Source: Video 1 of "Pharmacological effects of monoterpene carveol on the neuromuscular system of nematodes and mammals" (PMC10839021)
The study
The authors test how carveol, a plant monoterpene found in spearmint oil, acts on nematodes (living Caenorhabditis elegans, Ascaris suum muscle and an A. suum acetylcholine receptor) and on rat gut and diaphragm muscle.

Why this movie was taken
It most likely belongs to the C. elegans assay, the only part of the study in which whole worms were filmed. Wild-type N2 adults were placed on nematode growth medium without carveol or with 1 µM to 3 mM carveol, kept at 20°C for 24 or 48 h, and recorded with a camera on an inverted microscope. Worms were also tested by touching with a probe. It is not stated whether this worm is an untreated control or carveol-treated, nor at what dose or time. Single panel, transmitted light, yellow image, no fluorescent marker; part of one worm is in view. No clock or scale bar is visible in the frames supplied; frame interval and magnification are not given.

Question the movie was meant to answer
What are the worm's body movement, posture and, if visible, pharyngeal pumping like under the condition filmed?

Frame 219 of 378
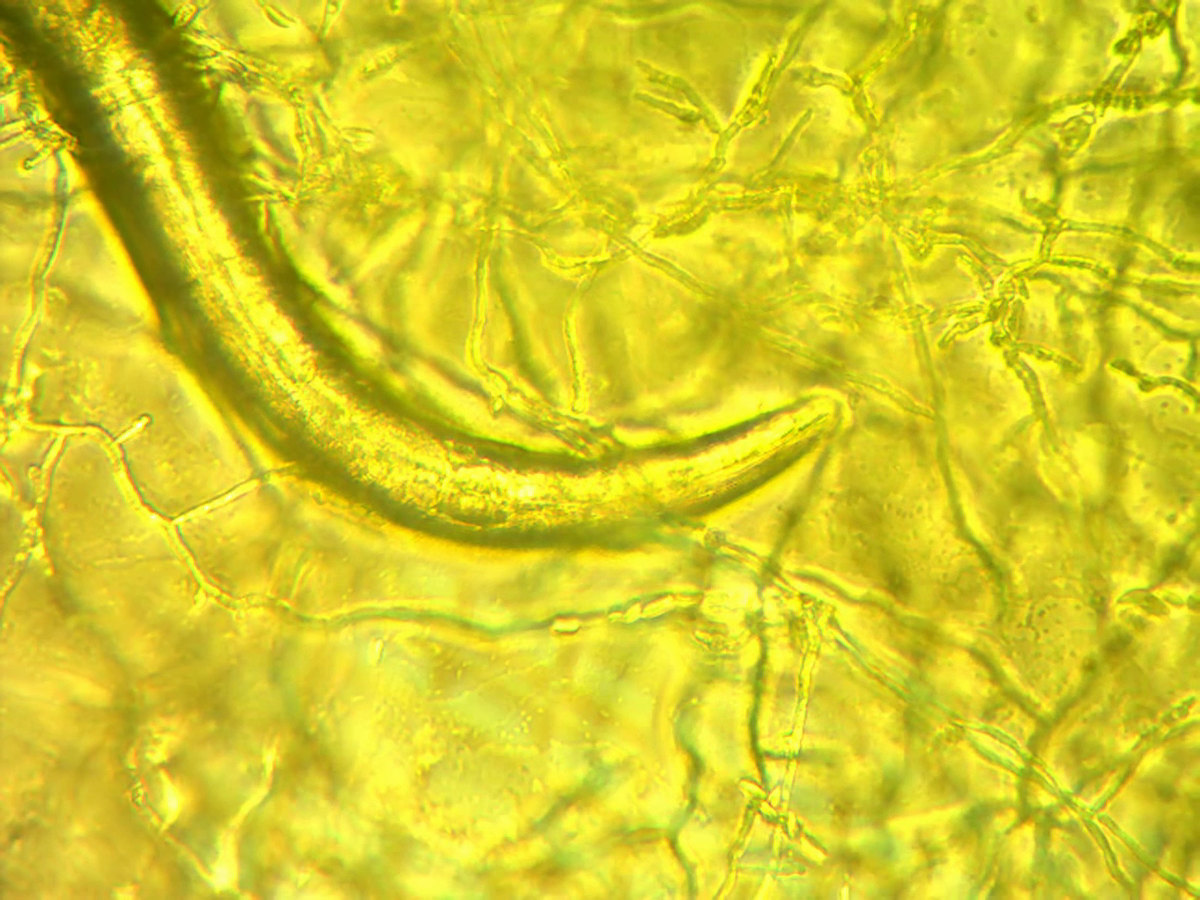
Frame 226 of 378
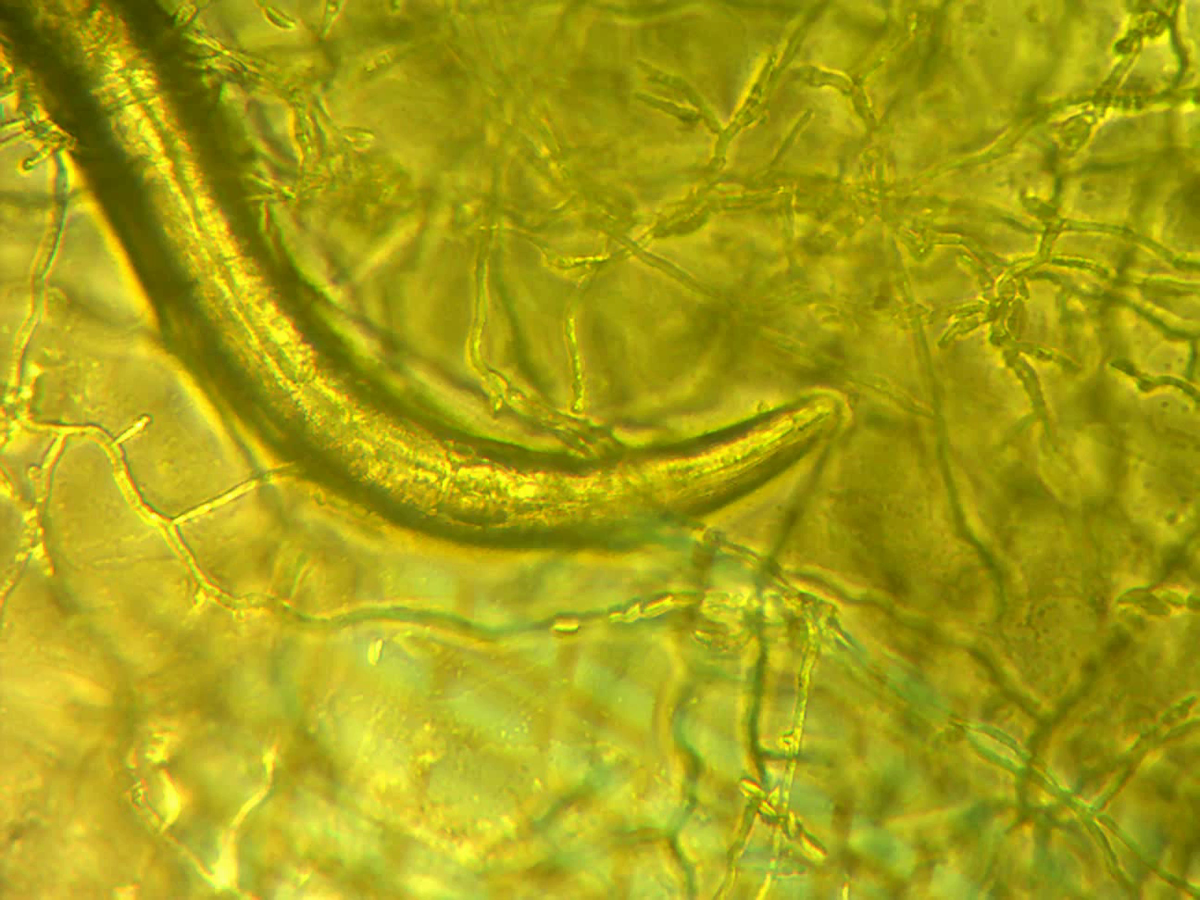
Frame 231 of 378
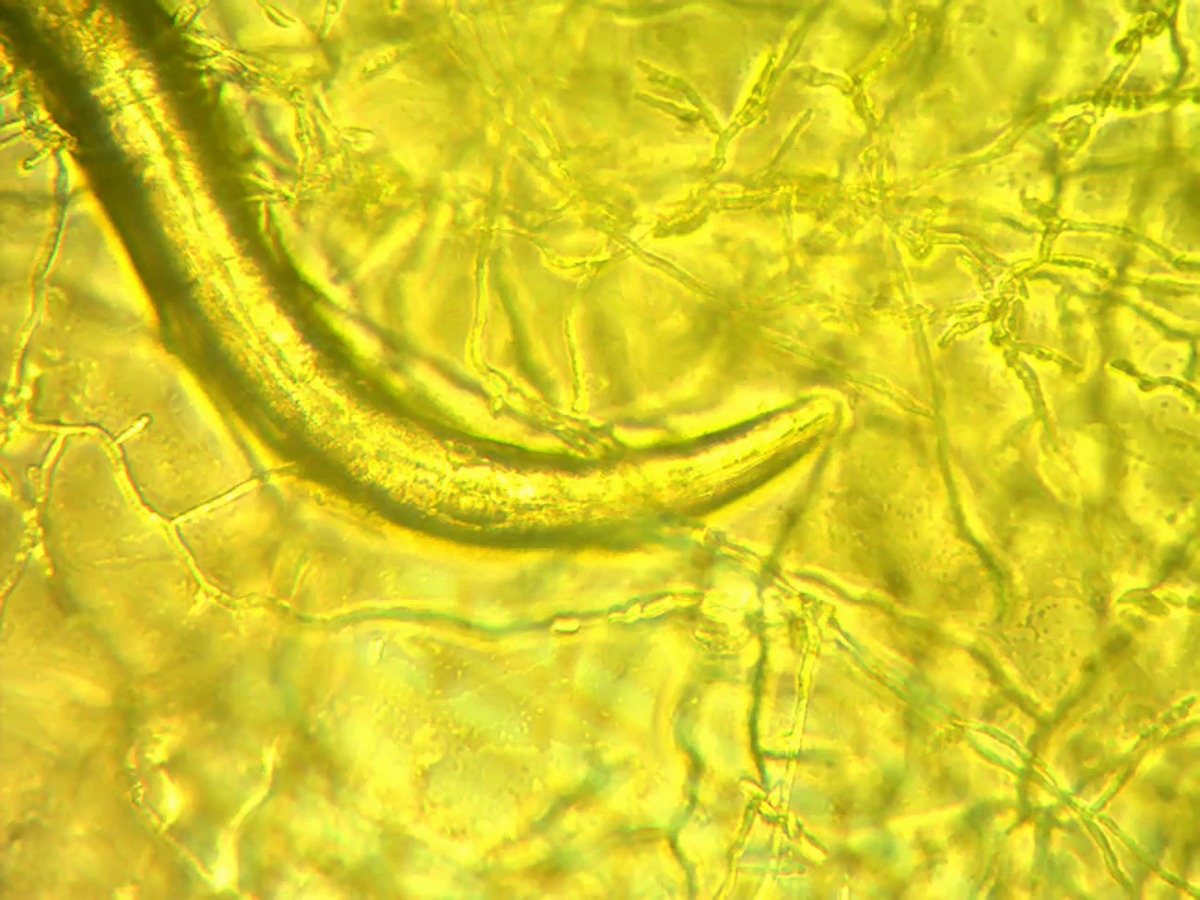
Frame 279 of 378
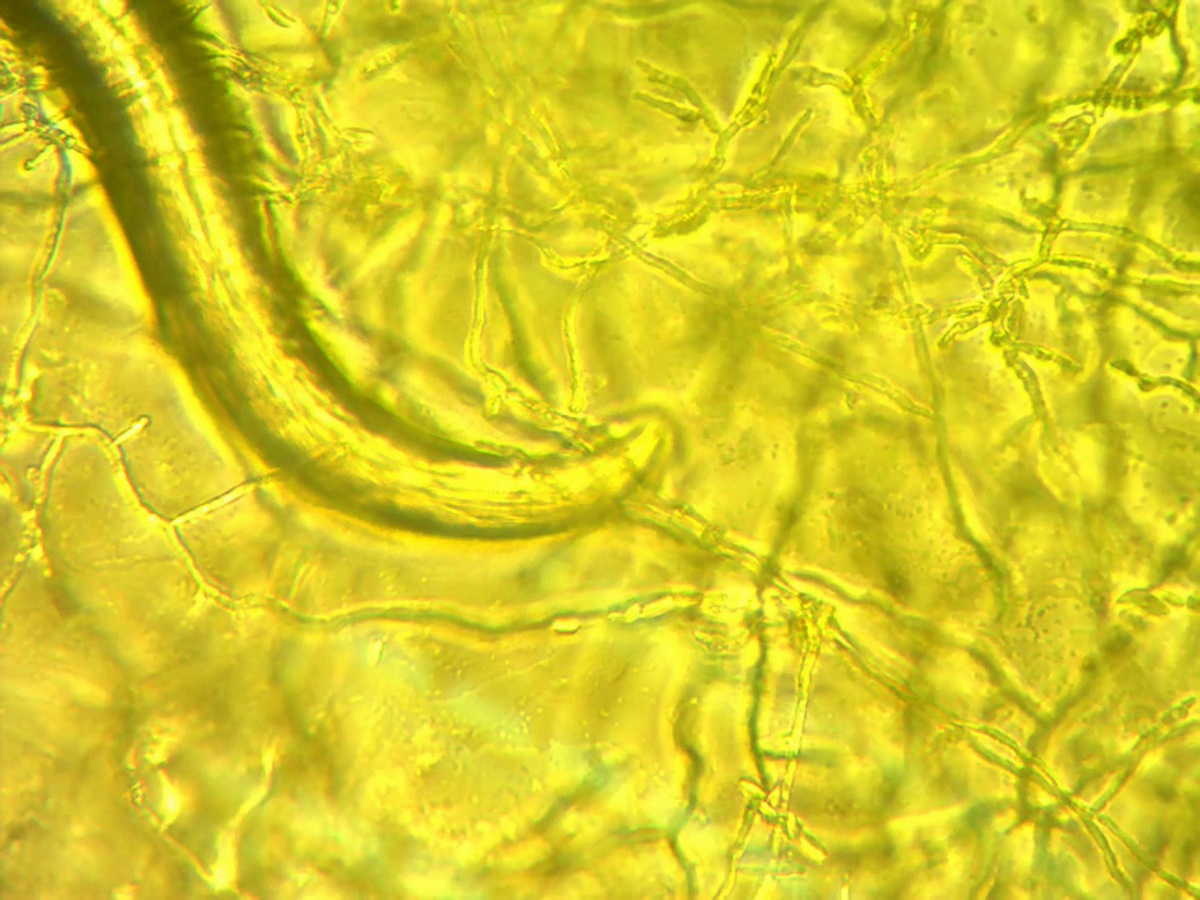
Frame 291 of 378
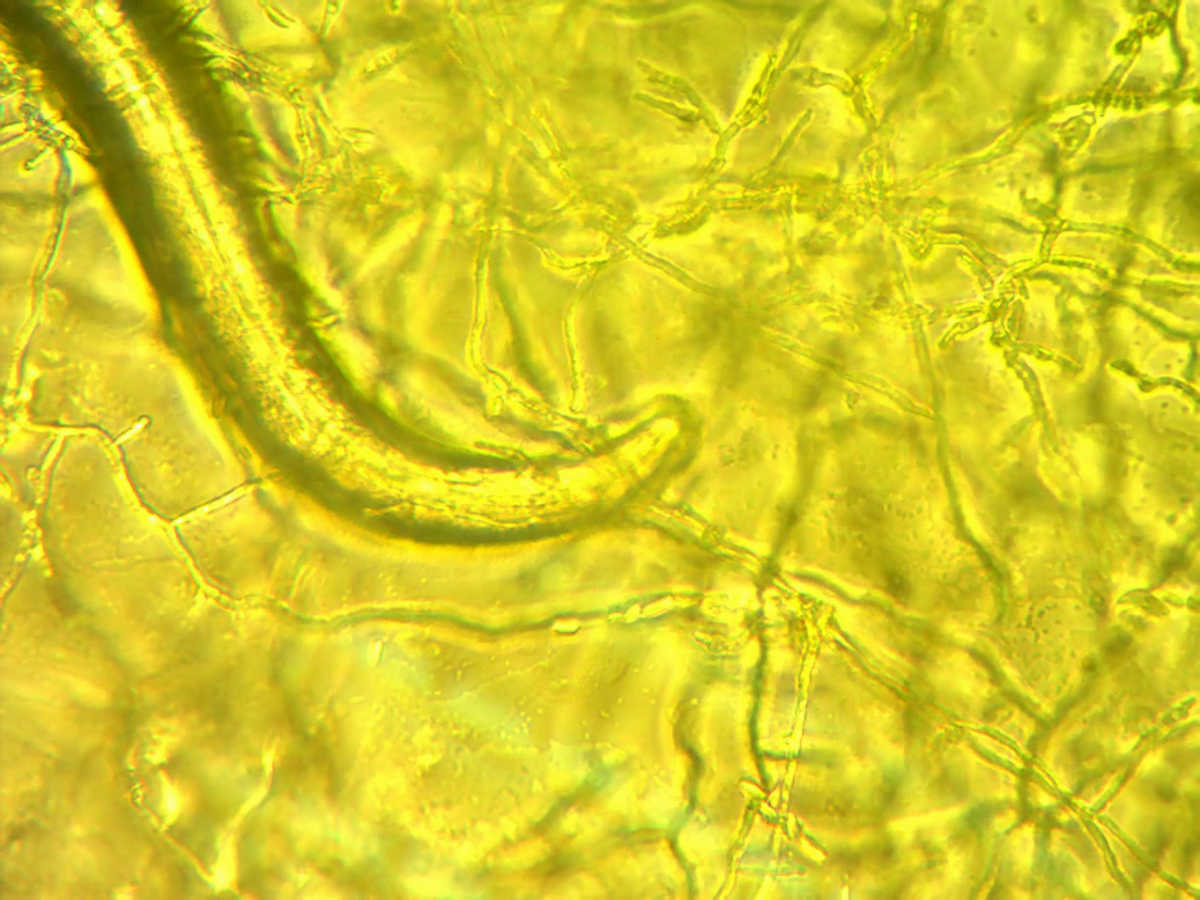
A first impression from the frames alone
A still worm makes one fast curl-and-withdraw soon after the second shading, but not after the first. Seen: no movement through the first shading (about 65) or the second (226-227). The end is still straight at 248, deeply hooked at 259 and retracted by 270. At the nominal 30 frames/s, the notes put onset about half a second after the light returned. Inference: low spontaneous drive with preserved ability to contract is possible, and complete paralysis is unlikely if the movement was active. Established: in C. elegans, gentle head touch drives backing and tail touch drives forward movement. Withdrawal of this end therefore fits touch near this end, whether it is head or tail. Touch at the unseen opposite end should usually push this end outward. No contact is visible, so a touch outside the field, a passive pull or chance remain possible.

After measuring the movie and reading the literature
Still worm jerks back, probably during a poke
In one clip of one worm, the visible end lies still, then curls and pulls back once while the dish or microscope was apparently being handled; this would fit the poke test the authors describe, but no poke is seen and a spontaneous movement is not excluded.

What cannot be tested comes first: no probe contact is visible, the treatment is unknown, and there is one event in one worm in one movie, with no sham or repeat. The cause is therefore inferred.

The movement itself is real. The visible part of the worm lies still for 243 frames, sharing a drift of about 1 px or less with its surroundings. Small apparent steps at 226 and 231 cancel and accompany light changes. The worm then starts to move at 244, bends strongly at 249, is deeply hooked at 257-262 and is withdrawn by about 186 px at 268. It re-extends by about 44% by the last frame (tip read by eye).

The surroundings move as well. At 249 the left filaments shift 9.6 px and the background about 2 px, with recoil mainly at 265-268. Worm and left filaments blur while right filaments stay sharp, so the left of the preparation was tilted or lifted. A cyan pane-like grid is present from 197 to 348. I infer a room window, imaged after a lid or other object was moved.

I favour an unseen poke or jog followed by an active withdrawal, at about 0.6. The hook and slow re-extension outlast the recoil of the medium, which favours muscle over passive pulling. Several measurements go against the poke. The grid covers 152 of 378 frames, so a random event would fall within it 40% of the time. At 244 the worm moved more than its background, so the medium did not demonstrably move first, and an entangled worm could drag the filaments. A dark rounded object moves in at the top right from about 355, after the grid has gone; if it is a worm, movement without handling occurs in this preparation. Spontaneous movement is thus a serious rival.

Light is a weaker rival: movement follows 1 of 2 shadings of similar depth, too few to exclude it. The head or tail direction argument is untestable because neither the end nor the contact site is known. Latency is loose, since the picture updates every 3-5 frames.

The nearest report is the source paper itself. Its worms were touched with a probe, and under carveol they still moved to touch after pumping stopped. Its Figures 1-4, which I opened, do not show whole worms, and the supplement holds only S1. Contraction on prodding in stationary worms is also known for ivermectin. What is left is an unreplicated description of partial re-extension. It cannot be attributed to carveol.

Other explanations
Spontaneous movement, with the worm dragging its medium (~0.2). For: 40% chance overlap with the grid; worm step exceeds background step at 244; moving object at 355-378. Against: 243 still frames in the visible part.
Passive pull without active response (~0.1). For: left filaments shift 9.6 px and blur. Against: deep hook; tip re-extends from 272 to 378 after the background has recoiled.
Response to shade or returning light (~0.1). For: 13 frames after shade lifts. Against: no movement after the first, similar dimming (1 of 2 only; not enough to exclude it). Much brightening is probably camera exposure recovery (inference). Light rouses ivermectin-paralysed C. elegans via LITE-1, but under UV/blue (abstract only).
Splice or playback fault: unlikely; the same filaments persist throughout, updates are only irregular.
Head or tail direction argument: untestable; end identity and contact site unknown.

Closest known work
PMC10839021 (opened): nearest; worms on carveol still move to touch after pumping stops. Same: still worm able to move. Differs: no time course, this clip not described.
PMC6901230 (opened): terpenoid paralysis scored by prodding; ivermectin worms stationary but contract when prodded. Same class, other compounds.
PMC12389580 (opened, passages): carvacrol stops pumping before movement; no touch result in those passages.
PMC13074280 (opened, passages): carvacrol and p-cymene; no matching event found.
PMC3750945 (opened, passages): head touch drives backing, tail touch forward movement.
PMC13110406 (abstract only): LITE-1 light arousal from ivermectin.
Left as new: only an unreplicated description of slow, partial re-extension in one worm, cause unknown.

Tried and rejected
Dropped from my first draft: 'the medium moved before the worm'. At 244 the worm step is larger (1.7 vs 0.6 px), and the background step is no larger than an apparent 0.59 px step at 220 caused with shading.
Lowered: the grid as proof of handling at the moment of the jerk, since it covers 40% of the movie.
Light-only trigger: disfavoured, not excluded. Global refocus: rejected, right filaments stayed sharp. Onset at 248-249: corrected to 244.
Pumping: a variation map shows no identifiable pharynx, so it cannot be judged. Width: no obvious change, uncalibrated. First displacement script failed and was replaced. No tip segmentation: tip positions are by eye.

